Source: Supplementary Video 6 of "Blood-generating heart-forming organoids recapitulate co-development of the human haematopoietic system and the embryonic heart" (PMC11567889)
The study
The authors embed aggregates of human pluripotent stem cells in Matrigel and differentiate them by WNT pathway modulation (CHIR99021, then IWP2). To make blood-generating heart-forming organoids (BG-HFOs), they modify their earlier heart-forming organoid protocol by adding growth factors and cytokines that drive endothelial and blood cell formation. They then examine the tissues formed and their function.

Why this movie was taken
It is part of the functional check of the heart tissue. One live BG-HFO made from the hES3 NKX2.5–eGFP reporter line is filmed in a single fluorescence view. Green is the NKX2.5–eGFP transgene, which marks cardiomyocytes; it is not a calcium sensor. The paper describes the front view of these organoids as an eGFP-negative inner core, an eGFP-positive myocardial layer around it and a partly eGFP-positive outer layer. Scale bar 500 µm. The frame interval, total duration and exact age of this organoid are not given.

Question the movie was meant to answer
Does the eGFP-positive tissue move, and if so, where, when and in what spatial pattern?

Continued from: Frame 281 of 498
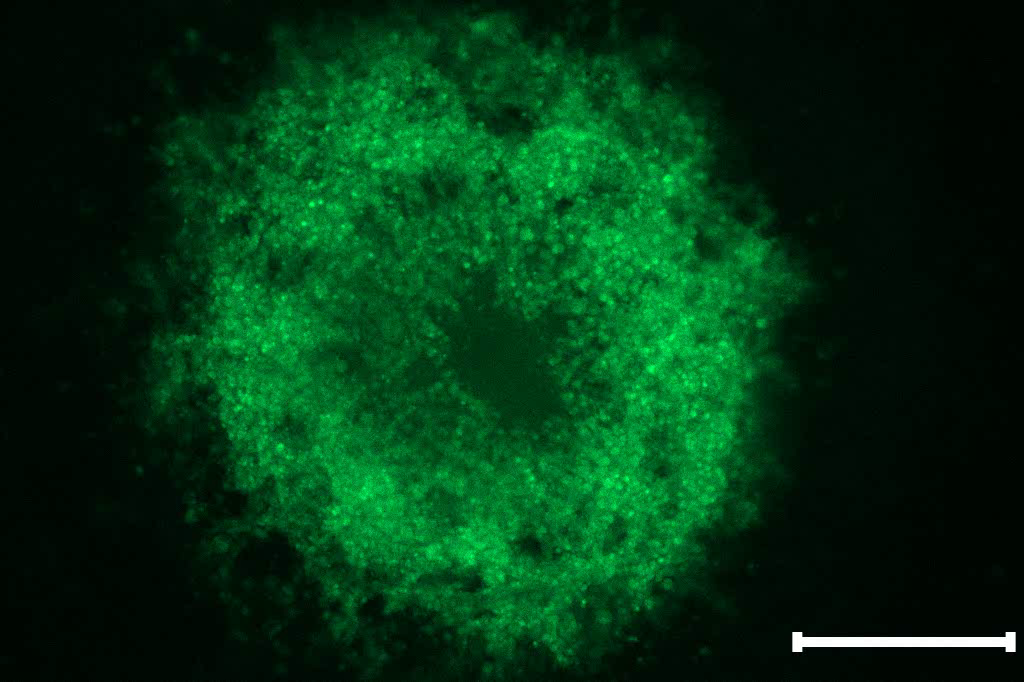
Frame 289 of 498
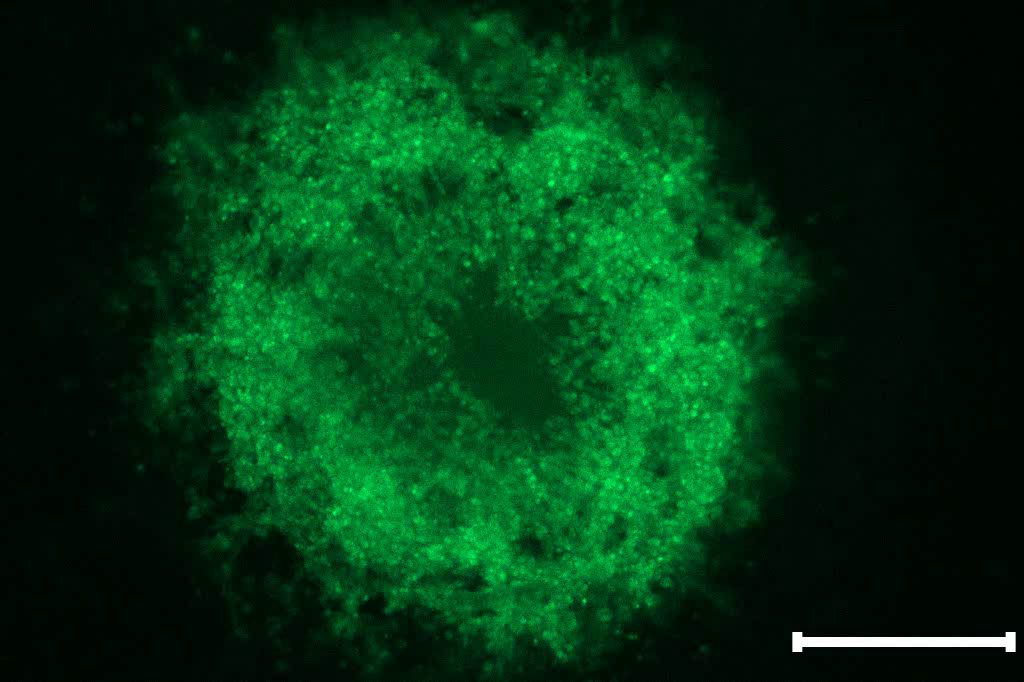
The myocardium makes its seventh contraction, right where a steady pacemaker predicted it. Cardiomyocytes in the wall away from the broad dim inner zone start to shorten at frame 282, about 48 frames after the sixth onset. That wall reaches its greatest displacement, about 12 µm, within two frames and takes about four more to recover most of it. The pull is faster than the return, as expected if sarcomeres shorten quickly and relaxation waits on calcium reuptake and elastic recoil, which eGFP does not report.

An unlabelled gap near that rim is moved inward and narrowed as the wall around it compacts by about 9% in area. The flank beside the dim zone follows about one frame later and is still about 4 µm from rest in the current frame. The dim inner zone stretches by nearly 3%, so the core opens slightly while the band shortens.

The last four spacings, about 46, 49, 51 and 48 frames, make a regular spontaneous rhythm the best reading of this stretch. One dominant pacemaker region exciting coupled cells is likely, but its cells remain unseen.

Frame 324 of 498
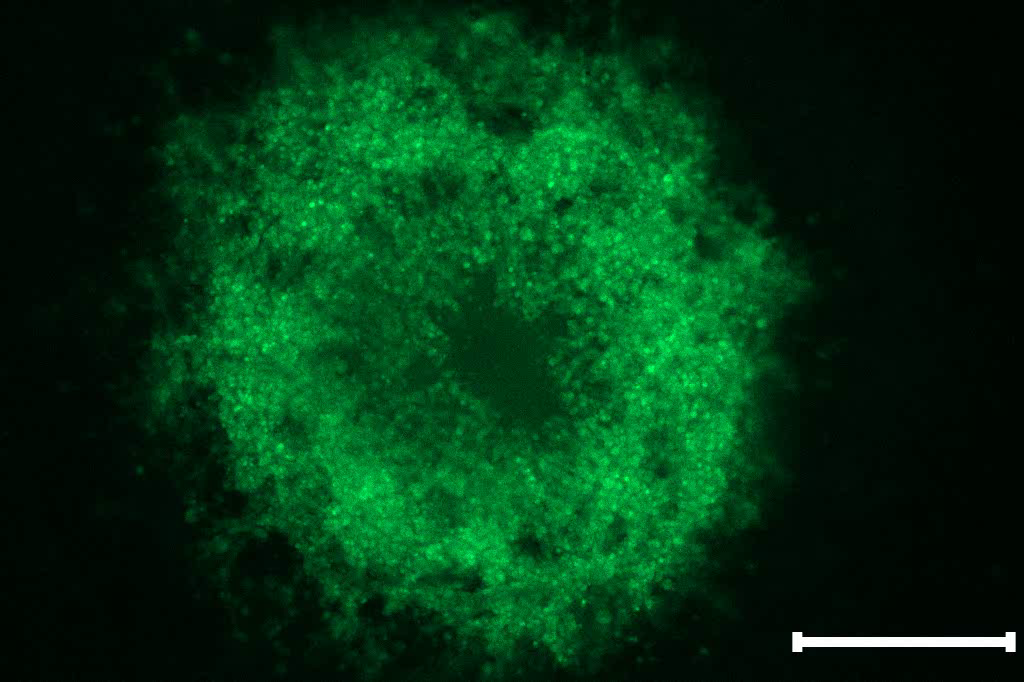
The myocardium finishes relaxing from its seventh contraction and goes back to rest. The flank beside the broad dim inner zone was about 4 µm from rest at frame 289 and settles by about frame 292. Individual bright cells and unlabelled gaps then hold position.

This flank therefore recovers about ten frames after the beat begins, leaving the ring still for roughly four-fifths of a cycle of about 48 frames. In cardiomyocytes generally, calcium returns to stores as the muscle relaxes, and pacemaker-like cells drift toward threshold during such a pause, but eGFP shows neither. Late activation and slow recoil both remain possible for the lag.

About 42 frames have passed since the seventh onset without another beat. That is still within the recent spacing, so a steady pacemaker would put the next beat around frame 330.

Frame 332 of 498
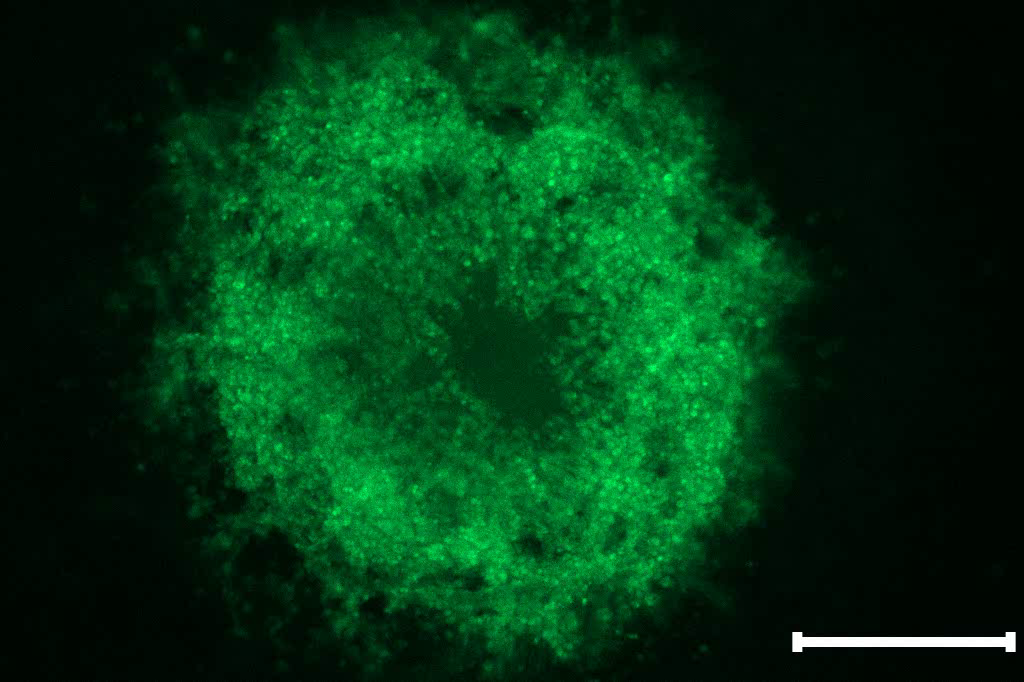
The myocardium makes its eighth contraction, a few frames earlier than I predicted. Cardiomyocytes in the wall away from the broad dim inner zone start to shorten at frame 325 and smear by the next frame. That wall is displaced by about 12 µm at its peak, with its area reduced by about 9%, and is within about 2 µm of rest by the current frame. The flank beside the dim zone follows about one frame behind, and is still about 5 µm from rest now.

This onset comes about 44 frames after the seventh, against 46–51 for the previous four intervals and 28 for one early interval. The rhythm is therefore recurrent but variable, and my prediction near frame 330 was too precise. Spontaneous pacemaker-like cells generally reach threshold with some beat-to-beat variation, which could explain this, but eGFP cannot show it.

The unchanged motion pattern and size suggest that timing varied while the starting site and the strength of shortening did not. The tissue around the core is again stretched by about 2–3% and pulled toward the contracting wall.

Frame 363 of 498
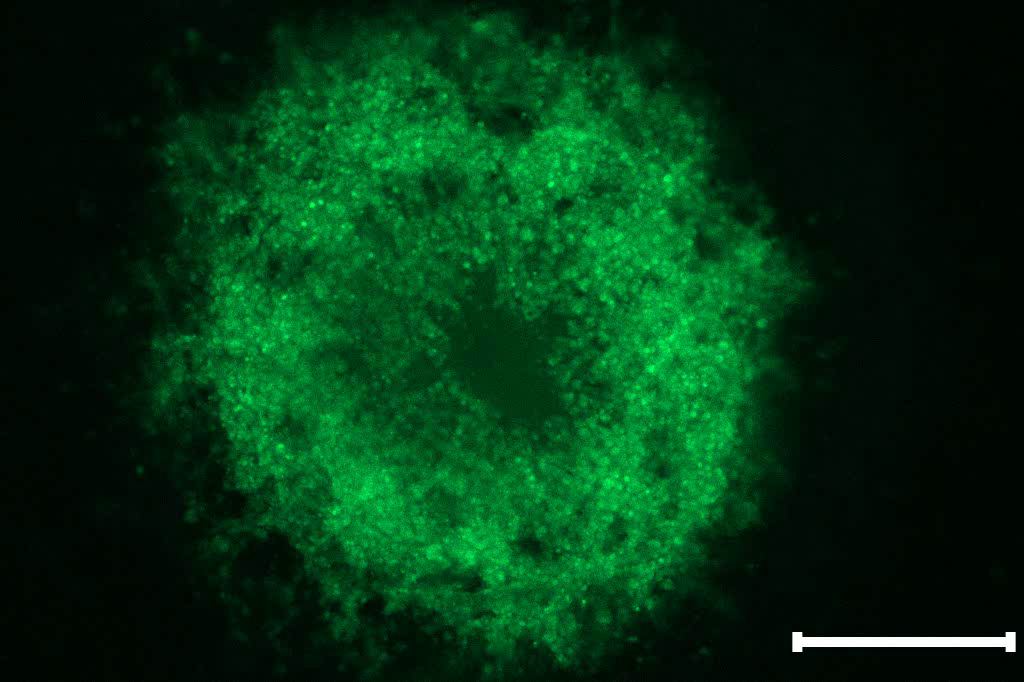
The myocardium finishes relaxing from its eighth contraction and then rests. The flank beside the broad dim inner zone, about 5 µm from rest at frame 332, settles by about frame 335. The ring then holds position to the current frame.

This flank recovers about ten frames after onset, as it did after the earlier beats. The early eighth beat therefore came from a shorter rest, without a clear change in the contraction–relaxation sequence. That probably places the timing variation in pacemaker-like cells reaching threshold, rather than in the contractile machinery, though eGFP reports neither.

About 38 frames have passed since the eighth onset without another beat. Given spacings of 28–51 frames so far, this quiet is expected and does not test the rhythm.

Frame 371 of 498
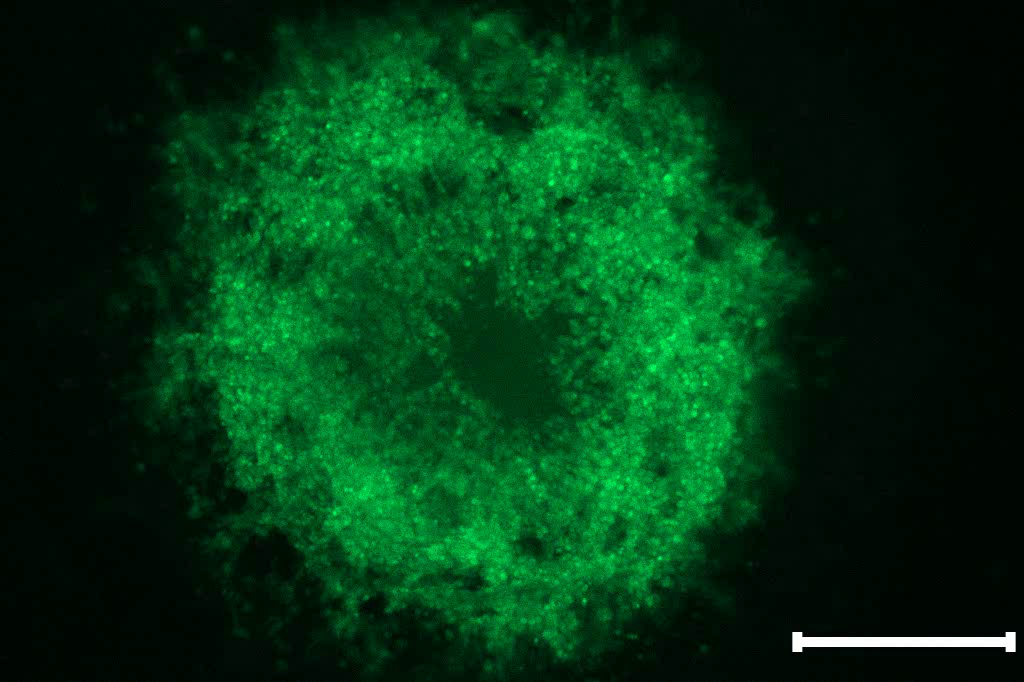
The myocardium makes its ninth contraction, beginning at frame 364 in the wall away from the broad dim inner zone. Cardiomyocytes there smear at frame 365, the wall is displaced by about 12 µm and compacted by about 9% within two more frames, and it is within about 2 µm of rest in the current frame. The flank beside the dim zone follows about one frame later and is still about 4 µm from rest.

This onset comes about 39 frames after the eighth. The last four spacings are roughly 51, 48, 44 and 39, so the variation I treated as beat-to-beat scatter now looks more like gradual acceleration, assuming constant frame timing. The time course of each beat has not changed, which supports that assumption. Pacemaker-like cells are probably reaching threshold progressively sooner, perhaps through slow drift in their membrane or calcium cycling, or warming by the excitation light; eGFP cannot distinguish these. An early spacing of only 28 frames shows that the rhythm can also shorten abruptly.

The starting site has not changed, which argues against a competing pacemaker elsewhere.

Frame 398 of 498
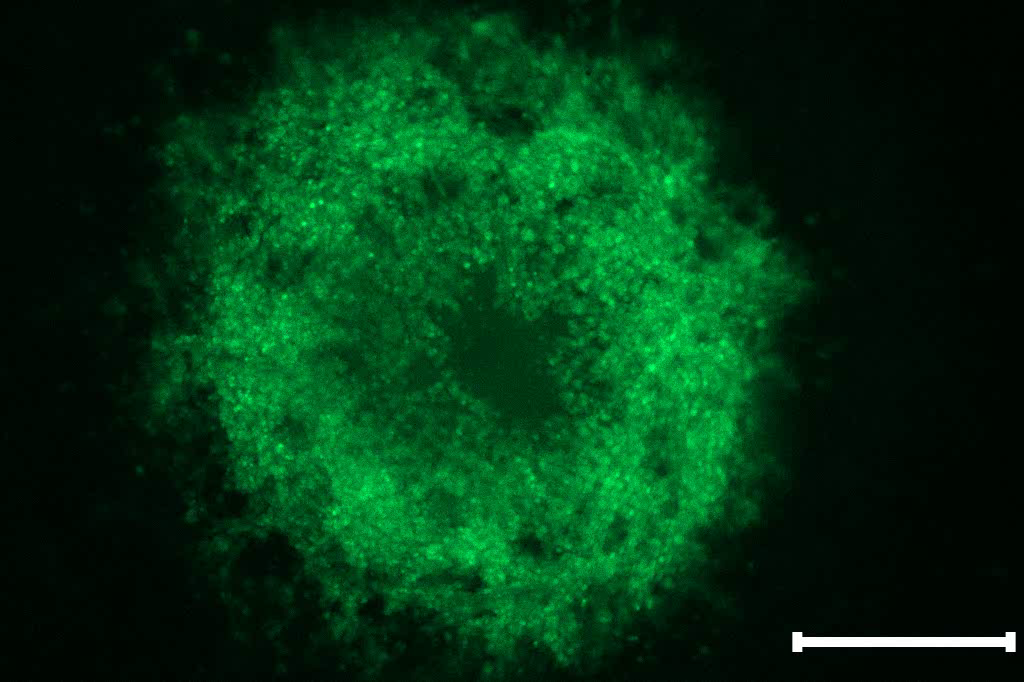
The myocardium relaxes from its ninth contraction, rests, and is caught starting a tenth. The ring is back at rest by about frame 374 and holds still through frame 397. In the current frame the cells along the wall away from the broad dim inner zone lose their outlines and have moved by about 2 µm, while the opposite flank has not yet moved. That matches the opening phase of earlier beats, although the full contraction and return have not happened yet.

This onset falls about 34 frames after the ninth, following spacings of about 51, 48, 44 and 39. Gradual acceleration is therefore better supported than random scatter, if frame timing is constant. The shortening comes out of the rest between beats, because contraction and relaxation still take about ten frames, so pacemaker-like cells are probably reaching threshold sooner. Warming by the excitation light or intrinsic drift could each cause this.

That the first wall moves while the far flank is still confirms the order again: activity or its mechanical effect reaches the flank later.

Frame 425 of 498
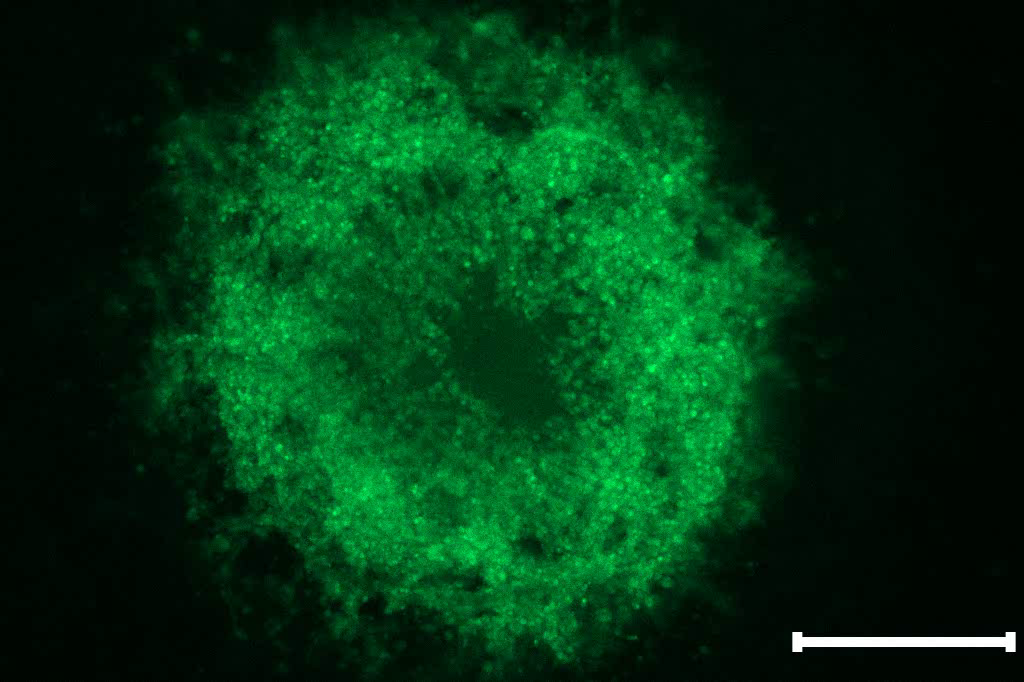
The myocardium completes its tenth contraction and then makes an eleventh after an abruptly shortened pause. The smear at frame 398 develops into a full beat that peaks near frames 401–402. By frame 403 the wall away from the broad dim inner zone is already recoiling while the far flank is still about 12 µm from rest, and the ring is still again by about frame 408.

Cardiomyocytes in the same wall then smear and shorten again at frame 417, and by frame 420 the ring is contracted to its usual extent. In the current frame the wall is within 1 µm of rest and the flank beside the dim zone within about 2 µm, so this beat is almost over.

The spacing is about 18 frames, roughly half the previous 34. A fall that abrupt goes beyond the gradual shortening of 51, 48, 44, 39 and 34. Pacemaker-like cells could have crossed threshold much sooner, or a second trigger near the same site could have fired. The size, site and order of movement are unchanged, so the tissue had recovered enough to contract fully after a rest of only about ten frames.

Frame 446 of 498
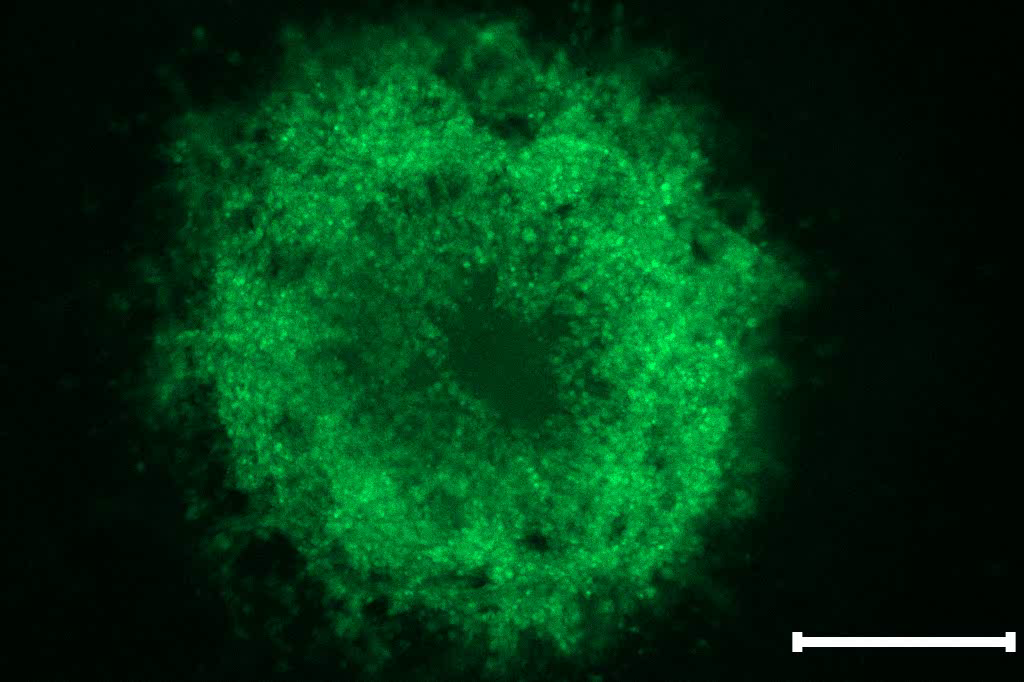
The myocardium settles from its eleventh beat, stays at rest, then contracts again within the last three frames. The flank beside the broad dim inner zone is within half a micrometre of rest by frame 428, and the ring keeps its position through frame 443. Cardiomyocytes in the wall away from the dim zone then begin to move and smear at frames 444–445. By the current frame that wall has moved about 13 µm, roughly one cell diameter, and the far flank already about 10 µm.

Small unlabelled gaps within the wall narrow, as expected when the band around them compacts. The margin of the core nearest that wall is drawn toward it, so the core is pulled open slightly and is not narrowed.

This twelfth onset falls about 28 frames after the eleventh, against 18 before it and 34 before that. The rhythm has therefore lengthened again without returning to the pauses of nearly 50 frames seen earlier. Variable threshold timing in pacemaker-like cells, on top of an overall quickening, fits better than a smooth acceleration from steady warming alone.

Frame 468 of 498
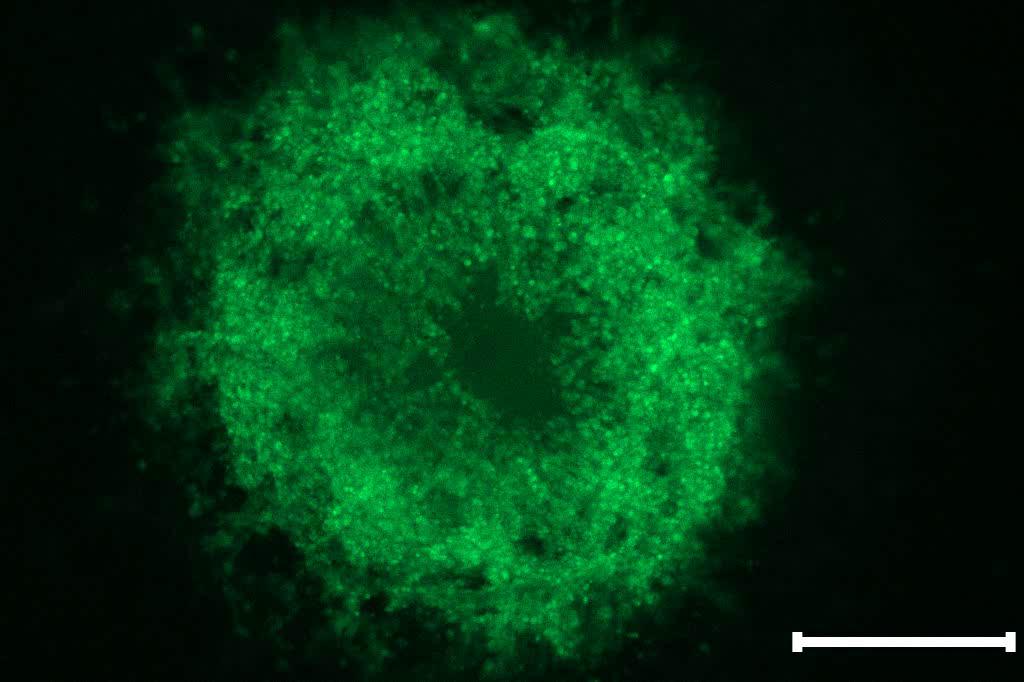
The myocardium relaxes from its twelfth contraction and soon makes a thirteenth, which is itself relaxing now. By frame 450 the wall away from the broad dim inner zone has recoiled to about 3 µm from rest while the flank beside the dim zone is still about 10 µm away. Both are within 1 µm by frame 454, and the small gap flattened within the wall has reopened.

After a rest of only a few frames, cardiomyocytes in the same wall begin to shorten at frames 461–462. At frame 464 the wall stands about 12 µm from rest and the gap is narrowed again. In the current frame the wall is within about 2 µm of rest and the flank still about 8 µm away. This beat is as large as the earlier ones and follows the same order.

The spacing is about 17 frames, after 18 and 28, so the rhythm is now clearly faster than the 46–51 frames of the long, slow stretch. Pacemaker-like cells are probably reaching threshold sooner, through intrinsic drift or warming. Contraction takes as long as before, so the lost time comes from the rest.

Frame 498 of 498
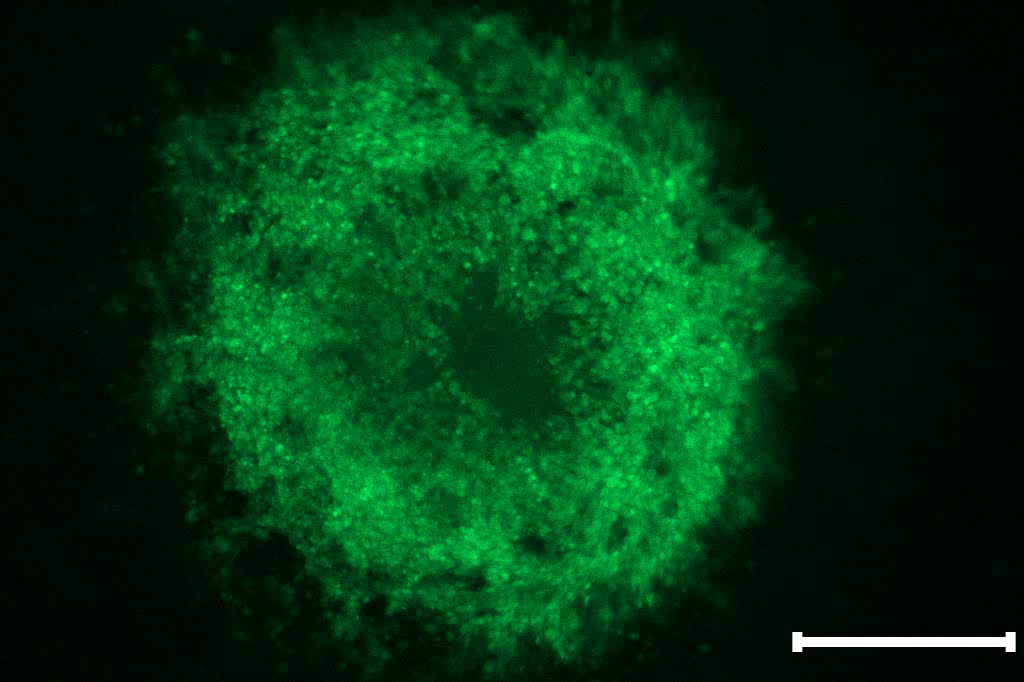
The myocardium beats once from frame 481, recovers, and is starting another contraction as the movie ends. It first settles from the thirteenth beat by about frame 472. Cardiomyocytes in the wall away from the broad dim inner zone then shorten again; at frame 483 that wall is about 12 µm from rest and the small gap in it is flattened. By frame 488 the wall has recovered while the far flank is still about 5 µm away, and all is still by frame 494. In the current frame the same rim smears into streaks after moving about 6 µm, while the flank has moved only about 1 µm.

These onsets are about 19 and 17 frames apart, against 46–51 between about frames 88 and 282. Each beat still takes about ten frames and displaces the ring by about 9 µm on average, so the time is lost from rest, and a change in frame timing is unlikely. Pacemaker-like cells probably reach threshold sooner, through warming or intrinsic drift, though one short early interval shows the rhythm was never strictly regular.

Overall, the eGFP-positive band beats spontaneously, starting in the same wall each time and reaching the opposite flank last. It stretches the centre slightly and does not squeeze it.

